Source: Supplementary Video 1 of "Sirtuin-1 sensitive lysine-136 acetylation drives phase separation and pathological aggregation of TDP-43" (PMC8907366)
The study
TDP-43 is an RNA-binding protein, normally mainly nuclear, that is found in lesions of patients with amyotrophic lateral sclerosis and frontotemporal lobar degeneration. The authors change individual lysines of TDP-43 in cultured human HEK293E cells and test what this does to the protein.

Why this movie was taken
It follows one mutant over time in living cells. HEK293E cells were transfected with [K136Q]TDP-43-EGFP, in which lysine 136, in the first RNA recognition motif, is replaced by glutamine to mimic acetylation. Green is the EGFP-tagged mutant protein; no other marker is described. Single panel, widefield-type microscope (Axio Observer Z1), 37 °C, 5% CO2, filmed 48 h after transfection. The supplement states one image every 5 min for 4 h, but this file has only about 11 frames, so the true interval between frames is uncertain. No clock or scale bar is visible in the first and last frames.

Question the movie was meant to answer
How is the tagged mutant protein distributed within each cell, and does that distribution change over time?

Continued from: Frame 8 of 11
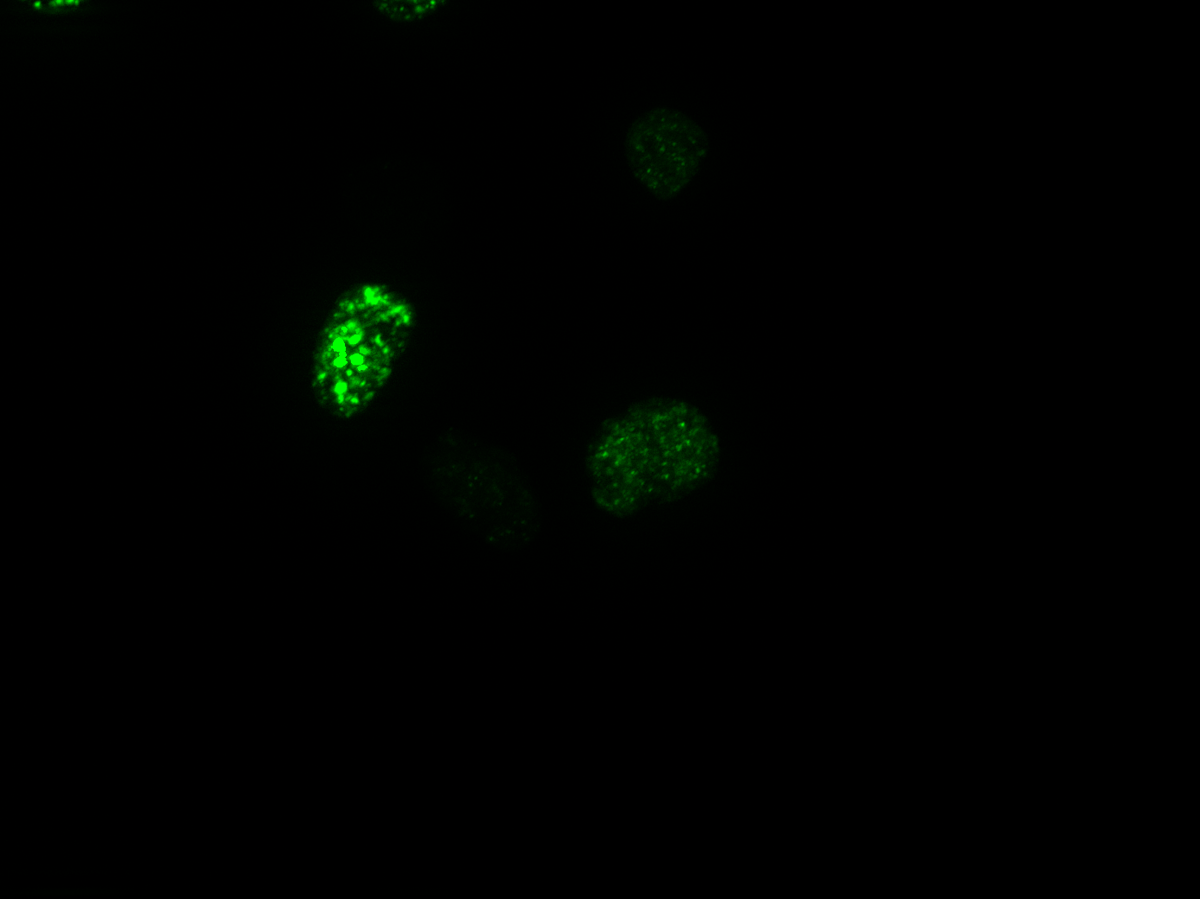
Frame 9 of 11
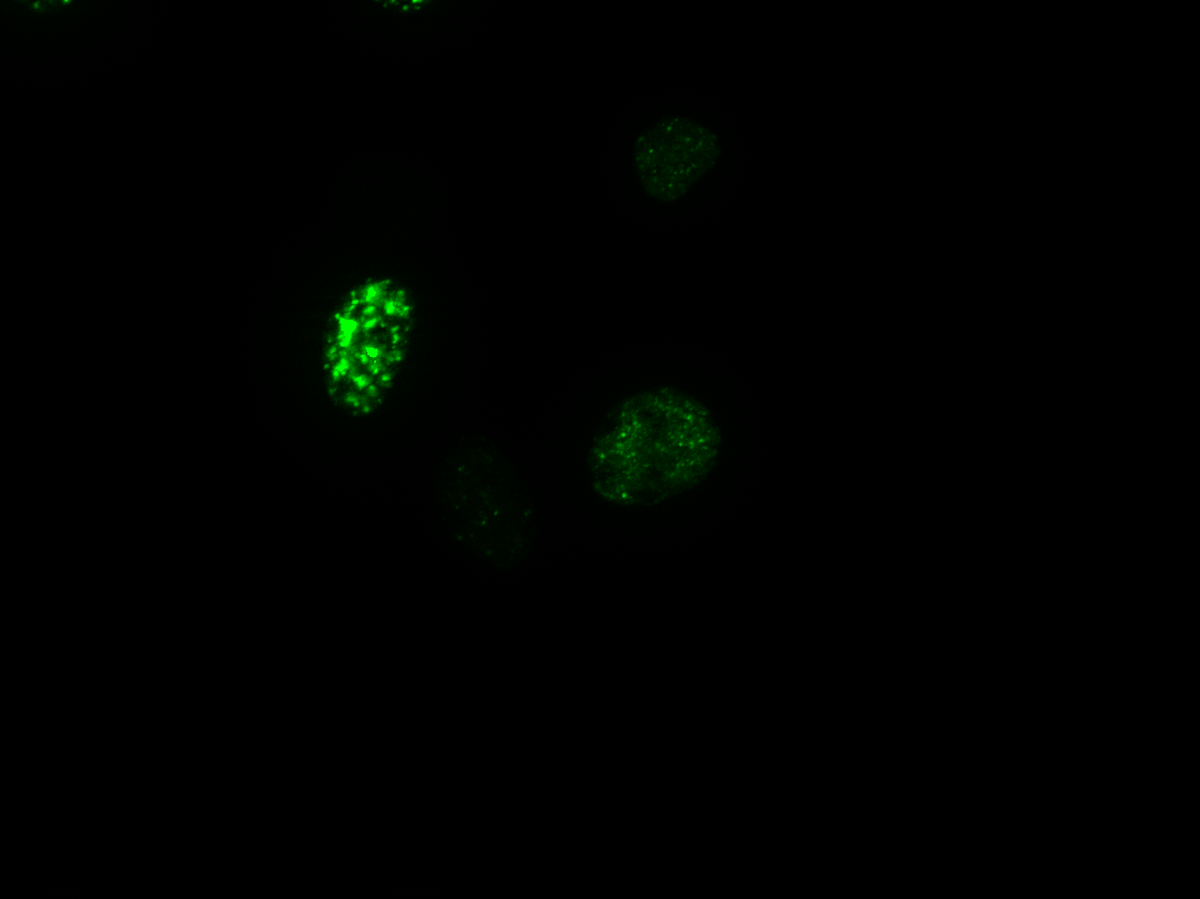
The mutant TDP-43 in the brightest nucleus stays condensed but has been rearranged again, and its bodies have not continued rounding or becoming fewer. About as many bright bodies remain, and their share of the signal is unchanged at about 44%, so net assembly has paused even though individual shapes keep changing. An angular, wedge-shaped mass now lies on the side where the necked pair was, while many mid-sized, irregular bodies are spread through the rest of the nucleus. The wedge could be that pair after coalescence, but the link cannot be traced, and a freely flowing drop should have relaxed toward a sphere. Its shape suits a viscous assembly, or several bodies packed against chromatin. The nucleus has narrowed and turned slightly, so a different focal plane may contribute.

The larger neighbour has lost most of its two-lobed outline and is nearly oval again, so that deformation was largely reversible, and its puncta remain small. The faint nucleus also keeps only sparse puncta, while both nuclei at the field edge still hold compact bodies. The cytoplasm remains dark.

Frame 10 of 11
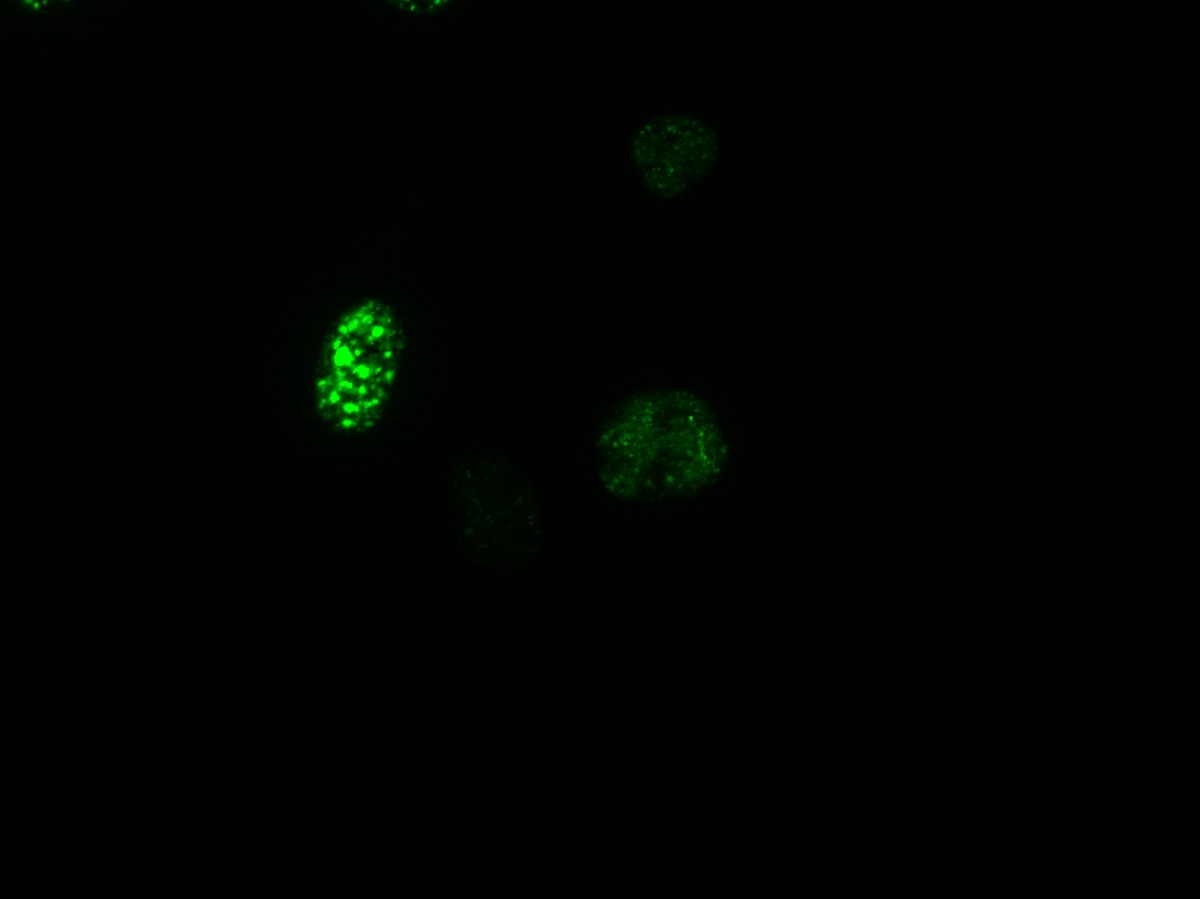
The mutant TDP-43 in the brightest nucleus is drawing into more compact bodies, and for the first time some of them can be tentatively followed. The largest mass keeps its place beside the same central body and dark gap, but its wedge has become a blunter, nearly round body. Slow relaxation under surface tension would do this, as would a tail of smaller bodies detaching or leaving focus. Several other bodies are also rounder and better separated, while some stay jagged, so the material probably ranges from slowly flowing to constrained by chromatin or RNA. The bodies still hold about the same share of the signal, so this is a change of shape more than further recruitment. The nucleus has moved with little change in size, so compaction is unlikely to be the cause, though sharper focus could contribute.

The larger neighbour and the faint nucleus still show only small puncta, those in the faint one barely visible. The small, isolated nucleus behaves differently: its signal is now about three-quarters above its starting level at unchanged size, and its foci have grown into a few small patches. Continued synthesis and import could supply this, with protein joining foci as the dose rises. The cytoplasm remains dark.

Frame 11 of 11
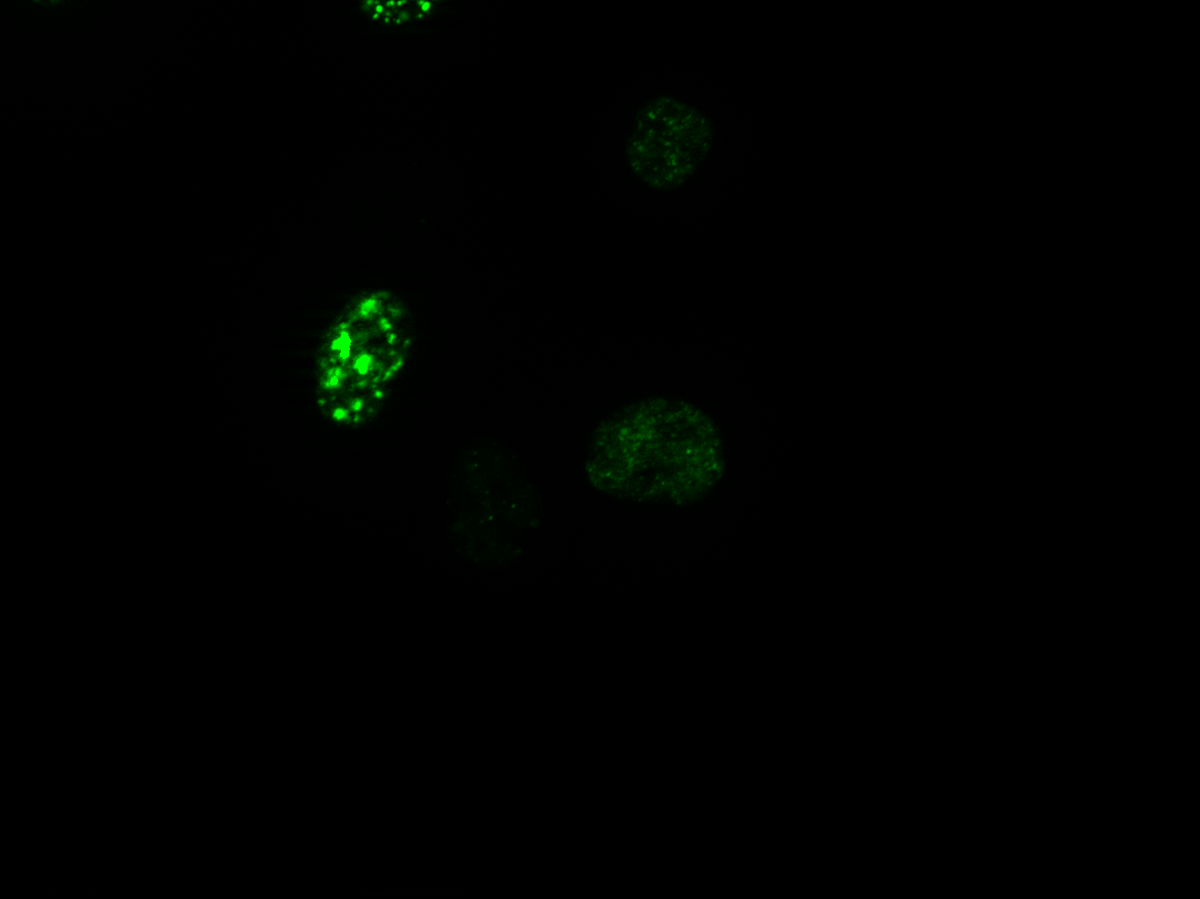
The mutant TDP-43 in the brightest nucleus ends the movie concentrated in fewer bodies, with much of the surrounding nucleoplasm dim. Part of this last dimming is probably optical, because the larger neighbour and the faint nucleus also lose about a fifth of their signal and the haze around every nucleus falls. The largest mass and the central body keep their relative places, so these two assemblies probably persist, while many mid-sized bodies between and around them are gone. Those may have fused, lost molecules to the larger ones or left focus. The largest mass has turned from nearly round to lobed, perhaps by taking in a neighbour; my earlier suggestion of relaxation under surface tension now looks weak, and viscous or chromatin-constrained material fits better. A row of protein along one side also stays elongated.

The nucleus entering at the field edge carries compact, rounder bodies over a dark background, so strong assembly is not unique to one cell. The small, isolated nucleus finishes about 80% brighter than it began, with coarse patches and darker gaps, a weaker version of the same change. The larger neighbour, though brighter, and the faint nucleus have only small puncta, so brightness alone does not predict assembly. Over the movie, a granular pool became coarse nuclear assemblies without visible cytoplasmic inclusions; without wild-type protein here, the mutation's contribution cannot be judged.

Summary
TDP-43 is imported into the nucleus, where RNA binding helps keep it soluble and its C-terminal tail promotes self-association. Glutamine at position 136 probably weakens RNA contacts and tips that balance toward assembly; in zebrafish motor neurons, RNA-binding-deficient TDP-43 shows enhanced nuclear phase separation (PMC11109982).

In frames 1–4 the brightest nucleus held a granular pool with small, shifting foci. By frame 5 these had coarsened, and in frame 6 a large lobed patch appeared. Foci held roughly 8% of its signal at the start, 20% in frame 5, 30% in frame 6 and 43–44% in frames 7–10. The darkest gaps dimmed by about 15% by frame 7 and 30% by frames 8–9, while total signal rose by at least a tenth, so recruitment from the pool may not be the only source. Bodies then changed shape, the two largest keeping their relative places since about frame 9. The last frame looks sparser still, but every nucleus lost haze then, so part of that is optical. Two nuclei at the field edge also acquired compact bodies, and a small dim nucleus brightened by about 80% and grew coarse patches.

The frame interval is uncertain. If the 11 frames evenly span the stated 4 h, frames are about 24 min apart and coarsening became clear after roughly 1.6 h; at 5 min spacing, after about 20 min.

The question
The movie answers this partly. The tagged mutant appears almost wholly nuclear throughout, though no DNA marker confirms it, and no cytoplasmic inclusions are visible. Its distribution within the nucleus clearly changes in the brightest cell, from granular with small foci (frames 1–4), through coarse foci (5–6), to large bodies over a dimmer pool (7–11). The nuclei at the field edge support this: they were finely granular or smooth with few puncta in frames 1–2 and held bright bodies from frames 6–8, assuming the same nuclei returned. The small nucleus changes more weakly and later, while the larger neighbour and the faint nucleus keep small puncta. The behaviour is therefore shared by several cells but not all. Individual fusion events and full three-dimensional distribution are not resolved, and without wild-type protein the change cannot be attributed to the mutation.

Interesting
First, assembly does not simply follow brightness. One edge nucleus began no brighter than the larger neighbour yet formed large bodies, and the small nucleus coarsened as its signal rose while the brighter larger neighbour did not. In companion movies of the same mutant, brighter nuclei do carry the coarser bodies, so dose probably matters alongside cell state or light-induced stress. Confidence is moderate to low, given so few cells and only partial views at the edge. Inducible expression with calibrated EGFP, wild-type controls and varied light doses would test it.

Second, the large bodies stayed lobed or angular, and a wedge (frame 9) became rounder (10), then lobed again (11). The material may be viscous, or confined by chromatin or RNA. Confidence is moderate for the shapes, low for the cause, since saturation and focus matter. FRAP, fast three-dimensional imaging and a chromatin label would help.

Third, the faint nucleus carried discrete puncta at very low dose, though most of its protein stayed in a weak diffuse pool. These may be RNA-rich sites or existing nuclear bodies that could seed larger assemblies. Confidence is good that the puncta exist, low for their identity. Co-imaging NEAT1 RNA and paraspeckle or speckle markers would test this.

